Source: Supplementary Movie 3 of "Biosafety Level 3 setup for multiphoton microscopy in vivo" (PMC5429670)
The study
The authors built sealed cabinets around a multiphoton microscope and its laser so that dangerous pathogens can be imaged, and tried the setup on mouse lung infected with Mycobacterium tuberculosis.

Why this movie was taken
It shows a live vibratome slice (about 900 µm) of lung from a Macblue x CD11c-YFP mouse, 36 days after intranasal infection with 1000 cfu of virulent H37Rv-DsRed, in medium kept at 37 °C, with the cabinet at low negative pressure (20 Pa). Macblue is CFP driven by Csf1r, CD11c-YFP is YFP driven by CD11c, and DsRed marks the bacteria; the display colours appear to be blue, yellow and red respectively (inferred, not stated). Each marker labels several immune cell types, and a cell can carry both. Single panel, 3D stack (listed as "90m", probably 90 µm deep), z-step 1 µm. 18 frames, printed clock 0 to about 25 min 20 s, so roughly 1.5 min apart. Scale bar 20 µm; the rainbow bar is labelled Time.

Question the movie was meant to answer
How do the Macblue and CD11c-YFP cells behave in infected lung, and how steady is the image at this cabinet pressure?

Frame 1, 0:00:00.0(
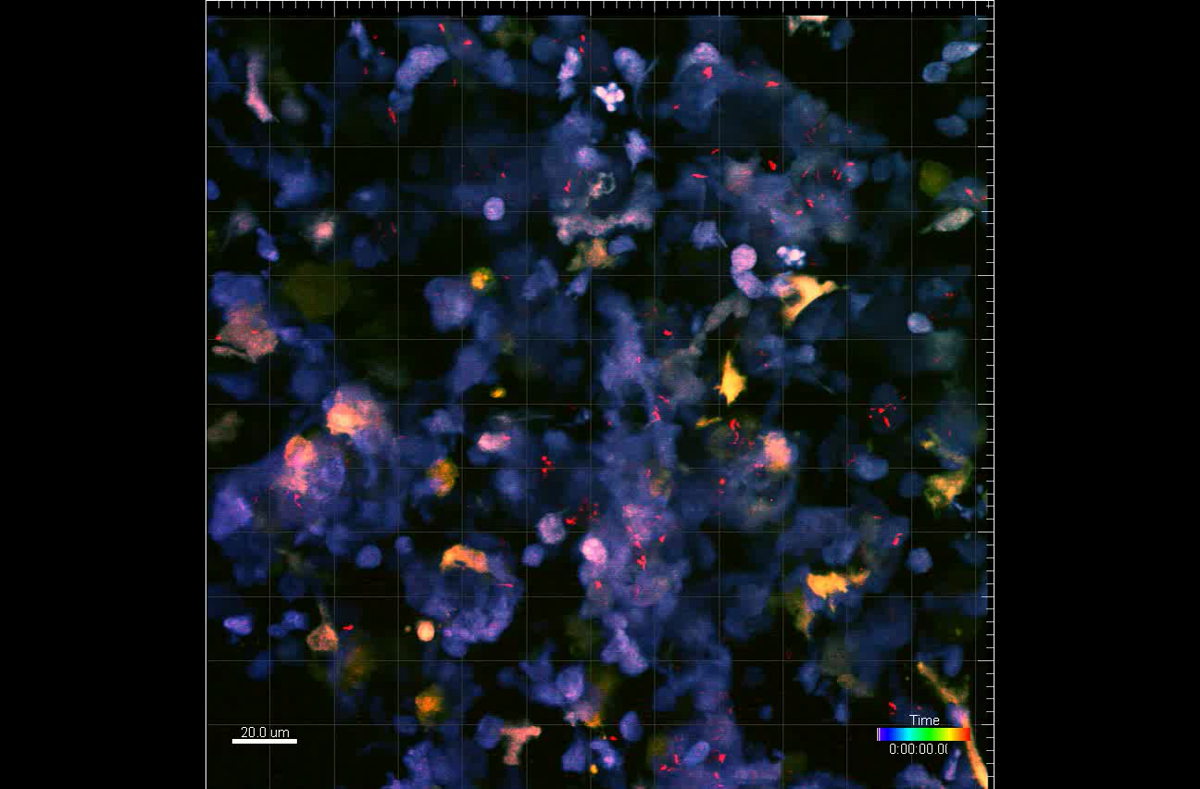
This is a lung about five weeks into tuberculosis, when, from other mouse work, T-cell immunity usually restrains Mycobacterium tuberculosis without clearing it. Inhaled bacilli settle in alveolar phagocytes, and monocytes leave the blood to become macrophages and dendritic cells that engulf bacteria, present antigen and build the infiltrate. In resting lung, Macblue CFP marks monocytes and alveolar macrophages and is lost from most other tissue macrophages [PMC4521583], so much of the Macblue signal here probably comes from recruited monocytes and their recent descendants. CD11c-YFP marks dendritic cells and many macrophages, alveolar ones included. A slice has no circulation, so the movie can test only how cells already present crawl, probe and meet bacteria, and whether the tissue stays steady enough to tell.

The infiltrate is already dense. Macblue cells range from rounded, monocyte-sized cells of about 6-8 µm to masses tens of micrometres wide, probably packed or enlarged macrophages. Fewer cells are strongly YFP-positive; some are angular or elongated with short processes, as dendritic cells would be, and several carry both reporters. DsRed bacilli, rods a few micrometres long, lie singly and in small groups, many over Macblue masses and others in unlabelled space. Overlap in a deep stack does not prove they are intracellular. Two bright, lobulated Macblue-positive bodies are probably blebbing cells, either living or apoptotic. Granulocytes with segmented nuclei are less likely, because they carry little of this reporter [PMC4521583] and nothing here labels nuclei. Motility cannot yet be judged.

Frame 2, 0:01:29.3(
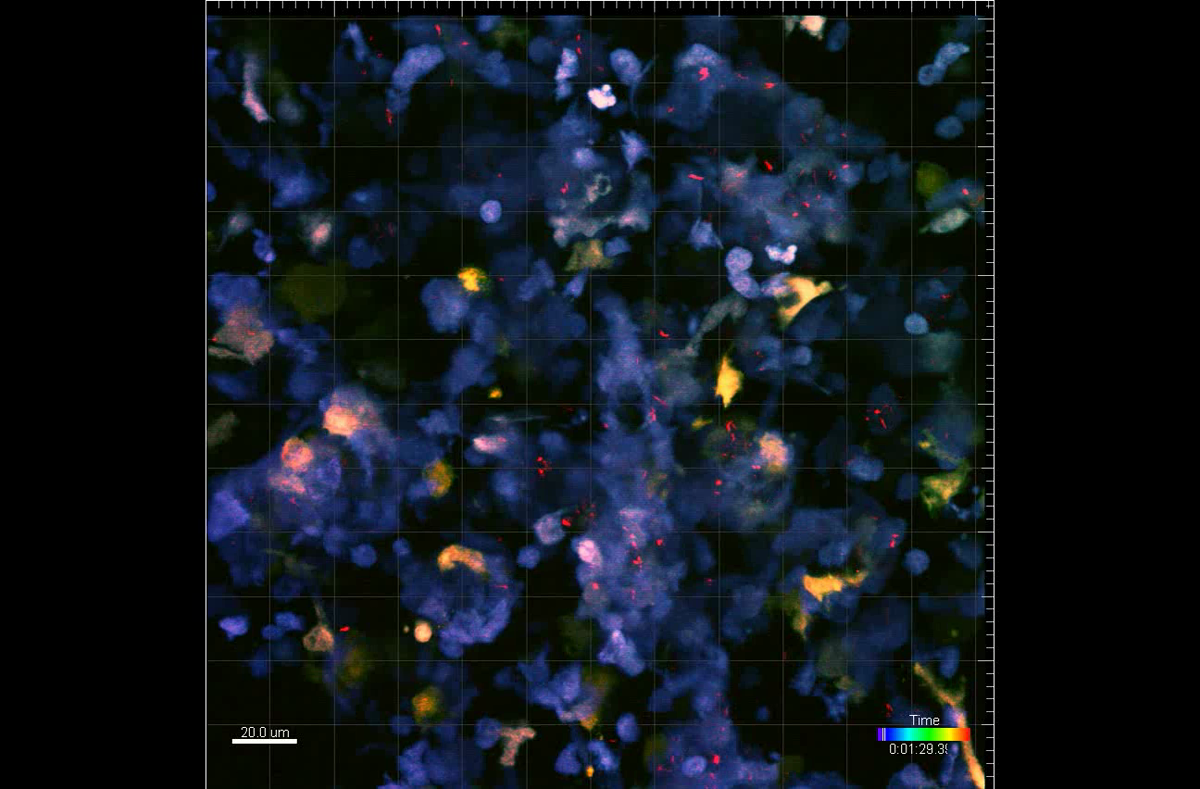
Over these 90 seconds the infiltrate mostly stays put, with a few cells actively remodelling their surfaces. Nearly everything, DsRed bacilli included, shifts together by about 1 µm, so this is tissue or stage drift, not migration. The large Macblue masses and the angular or elongated YFP-high cells keep their outlines, as anchored macrophages and dendritic cells would.

Against that background, both bright lobulated bodies rearrange: one begins to draw its separate lobes together, and the other, shifting about 2 µm toward a nearby pair of round cells, changes from a cluster to a lobed, elongated form. They are therefore not inert debris. Pressure-driven blebs pulled back by an actin-myosin cortex would explain this, either in a dying cell or in a live cell that moves by blebbing.

A small rounded YFP cell becomes irregular as it moves slightly toward its large Macblue neighbour, and a Macblue cell beside a bacterial cluster turns from round to angular, perhaps spreading toward it, though uptake is not shown. The overall loss of reddish tint from many cells is more likely a detection or bleaching effect than a change in reporter expression.

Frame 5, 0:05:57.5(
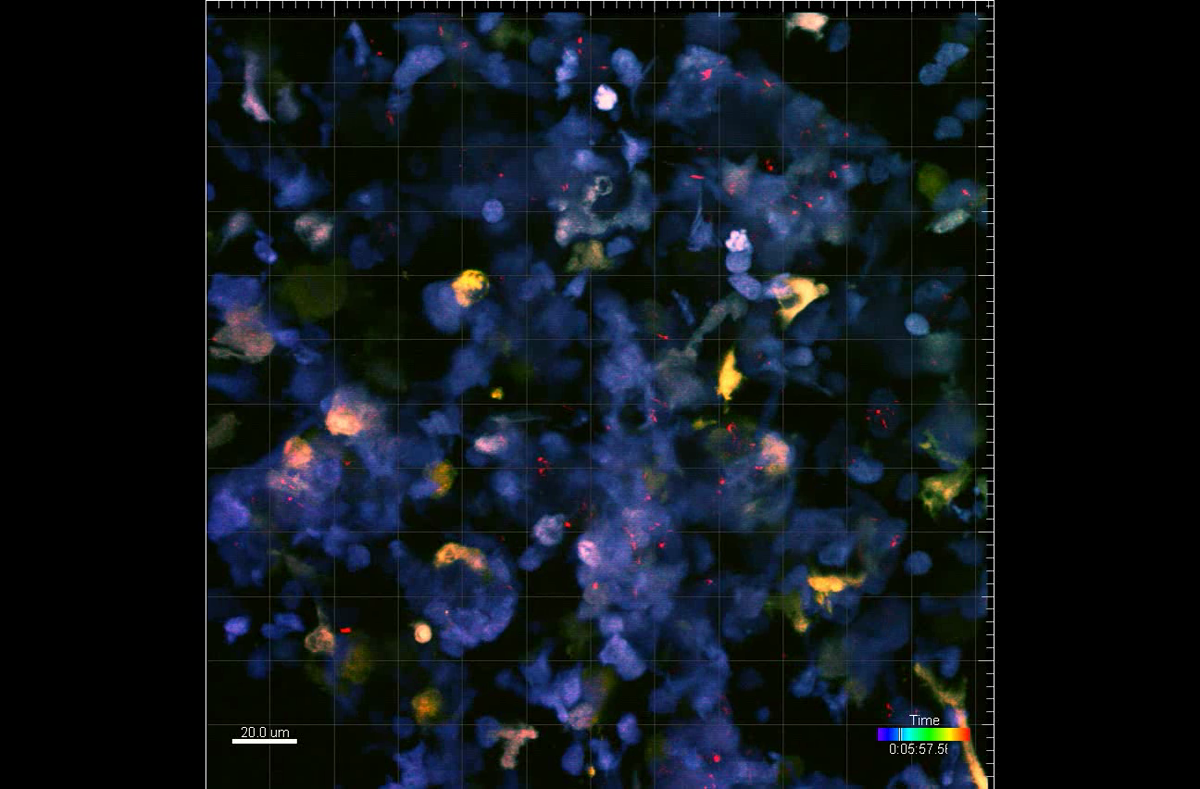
One leukocyte now clearly crawls through an otherwise anchored infiltrate. The lobulated Macblue cell beside the paired round cells first breaks up into small, linked lobes, then spreads toward the pair and gathers against one of them, about 14 µm away, in 4.5 minutes. That is roughly 3 µm/min, within the 4 ± 2.2 µm/min measured for interstitial Macblue monocytes in uninfected explanted lung [PMC4521583], while its neighbours and the DsRed bacilli stay within a micrometre or two. Stretching and regathering suggests a live cell pushing out blebs and squeezing through narrow gaps, and weakens the apoptotic reading for this cell. The other lobulated cell rounds up without travelling, so its state remains open.

The small YFP cell first slides about 2 µm onto the adjoining Macblue cell, then enlarges over it from about 7 to 11 µm, and shows a dark internal space bordered by a faint YFP rim, possibly a vacuole; it is probably spreading or moving up from deeper tissue. A Macblue cell draws out a longer slender process. The Macblue cell beside bacteria is rounded again with bacilli still alongside, so the suggested spreading toward them was not sustained.

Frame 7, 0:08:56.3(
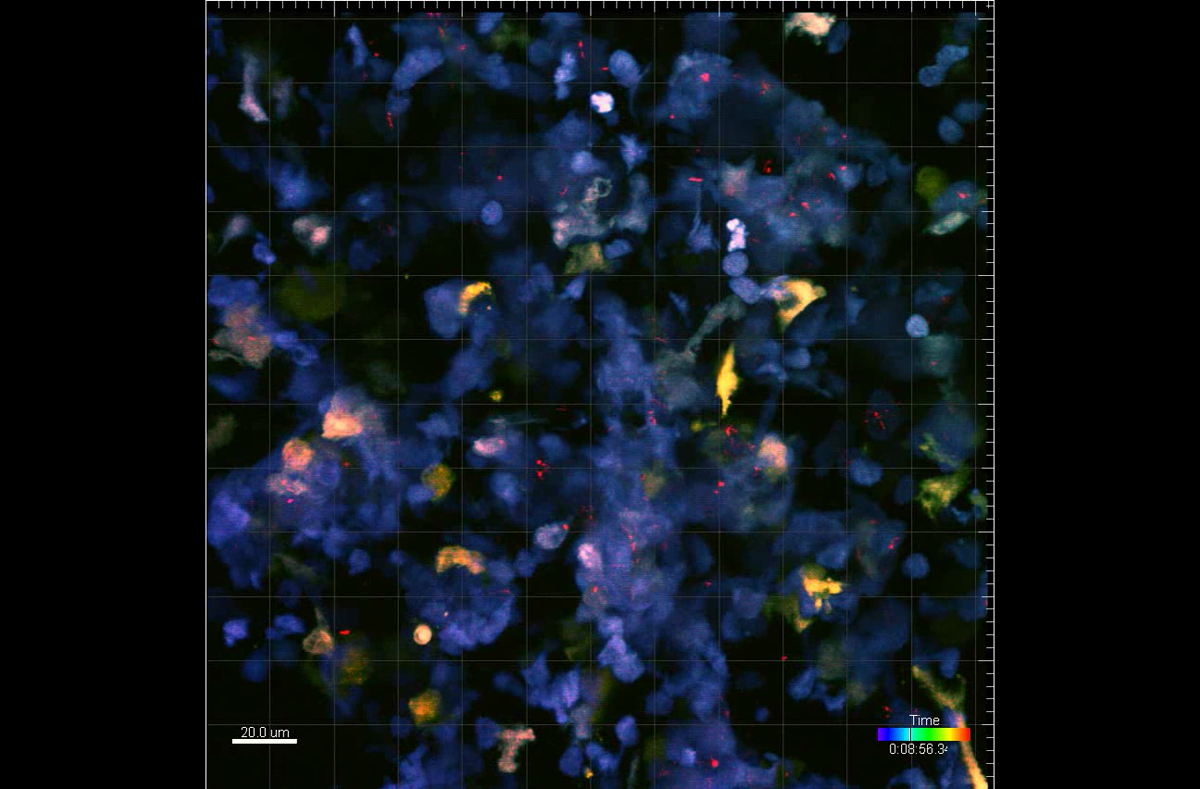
The YFP-high cells, earlier treated as anchored, now prove to be probing in place: they reshape their edges without leaving their sites, as dendritic cells do in other tissues. The spindle-shaped cell draws out from about 16 to 22 µm, narrowing as its lower tip extends toward a DsRed cluster without clearly reaching it. A branched YFP cell pulls in a side arm while keeping its lower branches. Local actin growth and myosin-driven retraction would explain both.

The YFP cell over its Macblue neighbour hollows out: its bright area falls from about 70 to 40 µm² and ends as a crescent, while a faint rim and a few YFP specks mark a dark space beside it. The whole outline stays about 11 µm wide, so the cell is redistributing its cytoplasm around a growing space, perhaps a vacuole, although a change in depth could contribute. The crawling lobulated cell has stalled: it separates into small lobes and regathers into two while still touching the round pair, so crawling is intermittent. A Macblue cell beside bacilli becomes teardrop-shaped, its point meeting one bacterium; this revives the idea of contact, but uptake is not shown. Bacteria shift only about 1 µm, with the tissue.

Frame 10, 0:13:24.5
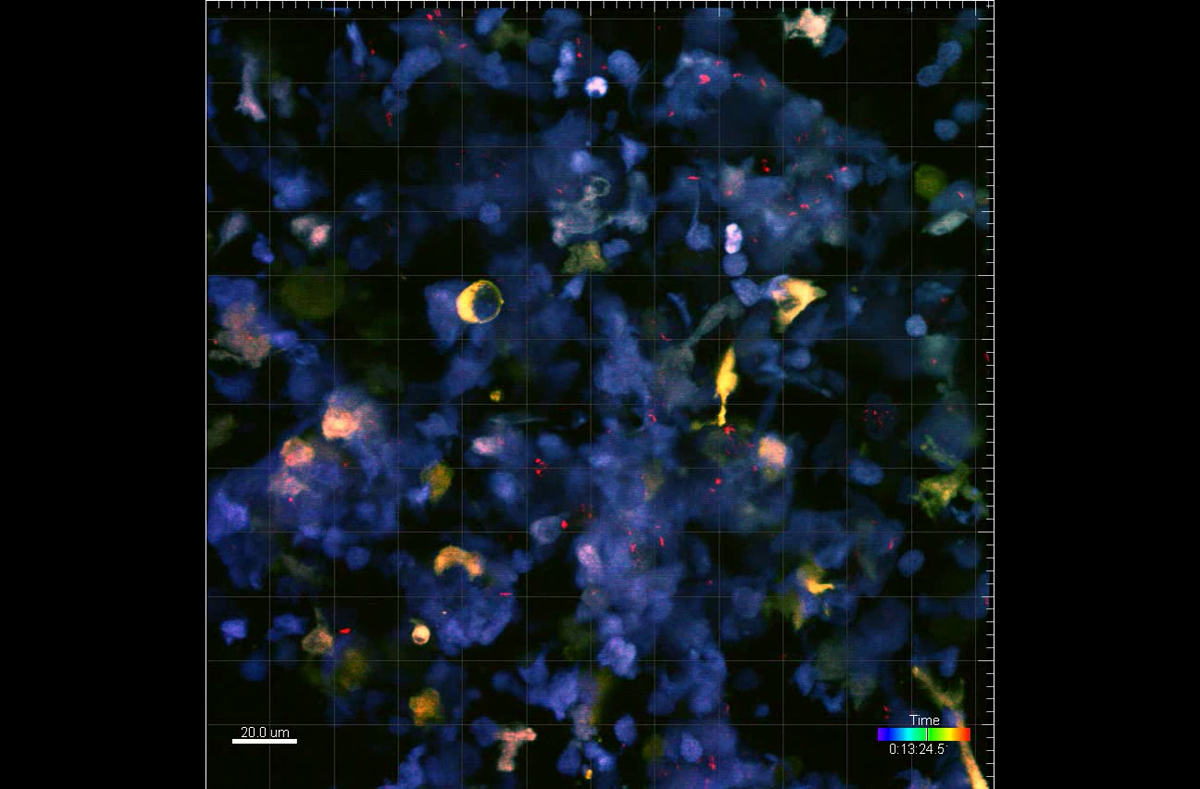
A YFP-positive cell over its Macblue neighbour forms a large chamber. Its crescent first sends a thin rim around a YFP-poor space, then closes into a ring within about three minutes. The cell widens from about 11 to 14 µm and then holds that size, its cytoplasm thick on one side. A vacuole pushing the cytosol aside, perhaps from fluid uptake, would explain this and the earlier dark spaces. It may instead be wrapping a neighbouring cell, or ballooning as it dies; the dim Macblue signal within the ring could come from a cell at another depth. Beside it, a Macblue bulge begins to emerge from under the edge of the large Macblue neighbour.

The second lobulated Macblue cell, now a compact ball, shifts about 5 µm, zigzagging as it slows, while its neighbours stay put. Without visible protrusions it could be crawling or merely jostled in open space. The other condenses beside the round pair. The YFP spindle's lower process thickens and extends about 3 µm, almost to the bacterial cluster. The branched YFP cell pulls in a lower branch and loses about a third of its bright area, by retraction or by sinking. DsRed bacilli largely stay in place, showing no clear uptake.

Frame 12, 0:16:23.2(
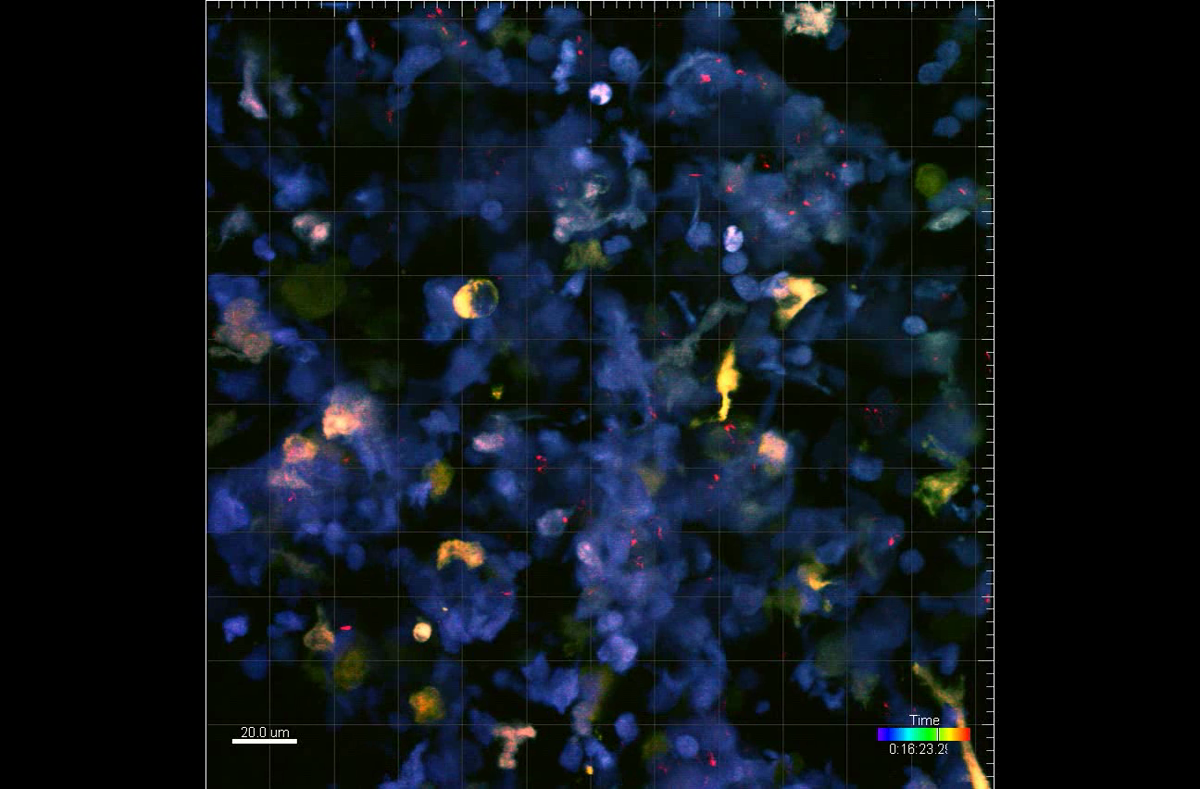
The YFP cell keeps its large chamber. Its cytoplasm gathers from a crescent toward a blunter mass on one side, yet the bright area stays near 65 µm² and the cell near 14 µm, so the chamber is neither refilling nor swelling further. Faint YFP mottling at the edge of the chamber could be cytoplasmic strands or folds seen through the stack. Ballooning death now seems less likely because swelling has stopped; a stable vacuole or a wrapped neighbour both remain possible. Next to it, the Macblue bulge becomes a distinct lobe at the edge of the large Macblue cell, probably a protrusion or a separate cell moving into view.

The Macblue cell beside a bacterium loses its teardrop point, rounds up and shifts about 2 µm toward it, mostly in the latter half of this interval. The DsRed spot now overlaps the cell's edge, strengthening the case for contact, but depth is unresolved and uptake unproven.

The second lobulated cell reverses, moving about 3 µm back toward where it started, as a compact ball; the other stays against the round pair, rearranging its lobes. The YFP spindle's process stalls short of its bacterial cluster, and the branched YFP cell shrinks further, from about 60 to 40 µm². Most neighbouring cells hold their positions.

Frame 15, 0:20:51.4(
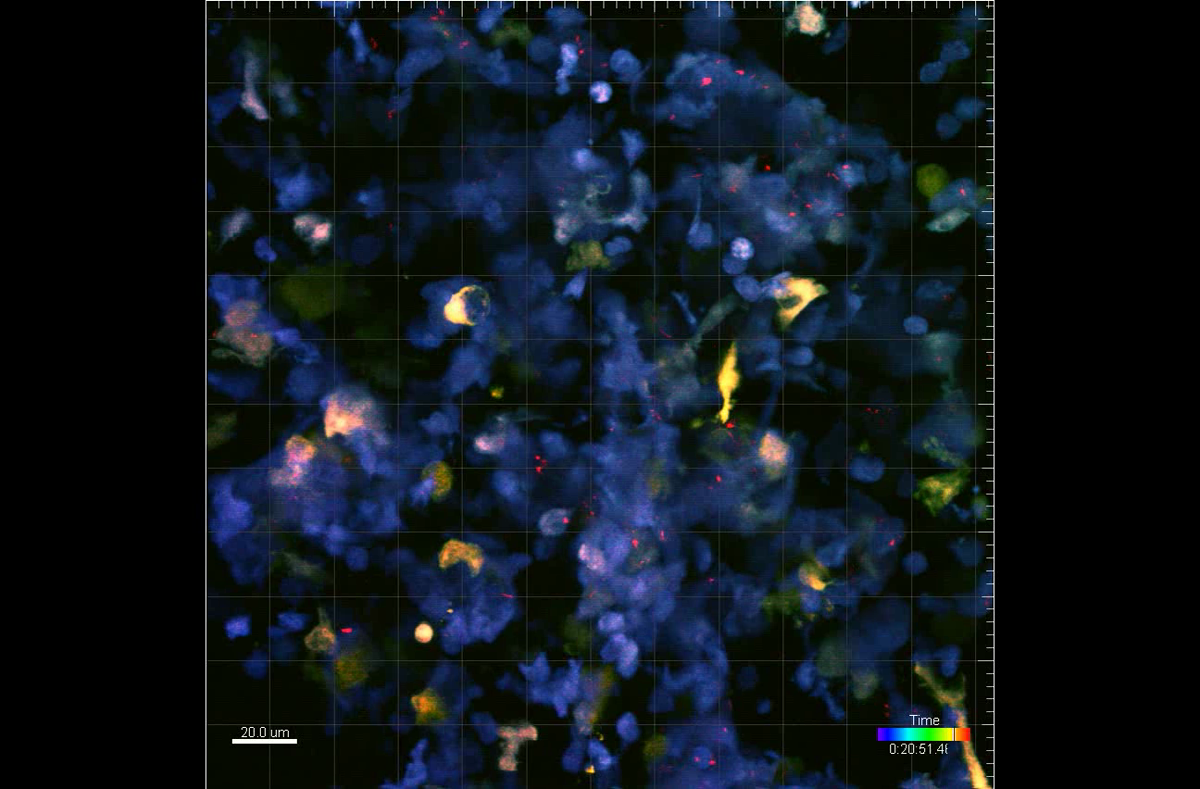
The chambered YFP cell shifts and reshapes while keeping its chamber. Its cytoplasm withdraws to one side as a blunt cap, with two arms still cupped around a YFP-poor sphere. The rim becomes thin and beaded, then looks more continuous, as the cell moves about 4 µm toward its cap side. The Macblue signal inside matches a Macblue cell that already lay at that place before the chamber moved over it, so it probably comes from another depth and does not show a wrapped neighbour. The adjacent Macblue lobe reaches about 4-5 µm outward over the same minutes, while the large cell beside it stays fixed; either both are motile or one pushes the other.

The lobulated cell by the round pair, elongated at first, rounds up within about 90 seconds and presses about 3 µm closer to its partner, probably by cortical contraction. The other has stopped travelling. The YFP spindle's process first pulls back about 2 µm, then creeps out again to within about a micrometre of its DsRed cluster, so it is probing rather than growing steadily. The Macblue cell keeps its bacterium at its edge without visibly internalising it. Elsewhere cells and bacilli largely hold position, so these movements are not tissue drift.

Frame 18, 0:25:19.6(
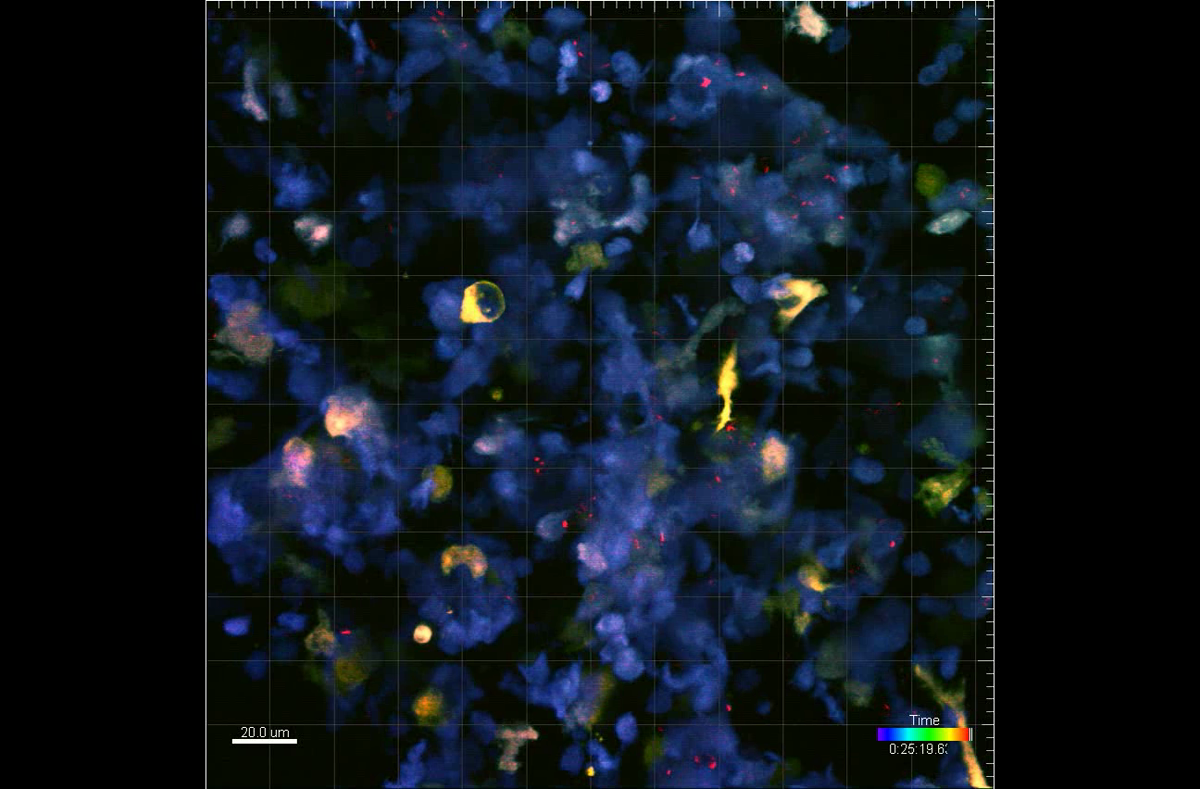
The chambered YFP cell reverses its course and carries its chamber along. Over these 4.5 minutes the whole cell moves about 4-5 µm toward its chamber side, while the large Macblue cell beside it stays put and the smaller Macblue lobe rounds into a separate ball and moves back about 4 µm too. Shared pushing between the two is therefore possible as well as crawling. The rim closes into a smooth, continuous ring, so the two cupped arms probably belonged to an intact shell that was thin in places. A closed, roughly spherical chamber that travels with the cell favours a large vacuole, with the faint Macblue signal inside it probably coming from another depth. YFP specks, seen inside several times before, are prominent again at the end and could be cytoplasmic strands or trapped material; an engulfed neighbour is not excluded.

The YFP spindle holds still at first, then draws its process into a fine tip about 2 µm longer, reaching beside the DsRed cluster without visible capture. The branched YFP cell regains a lower branch. Both lobulated cells have largely stopped travelling and fade, as several stationary Macblue cells do, and the Macblue cell still keeps its bacterium at its edge. Most other cells stay within a micrometre or two, so the tissue is steady enough to reveal individual motility, but uptake remains unproven.

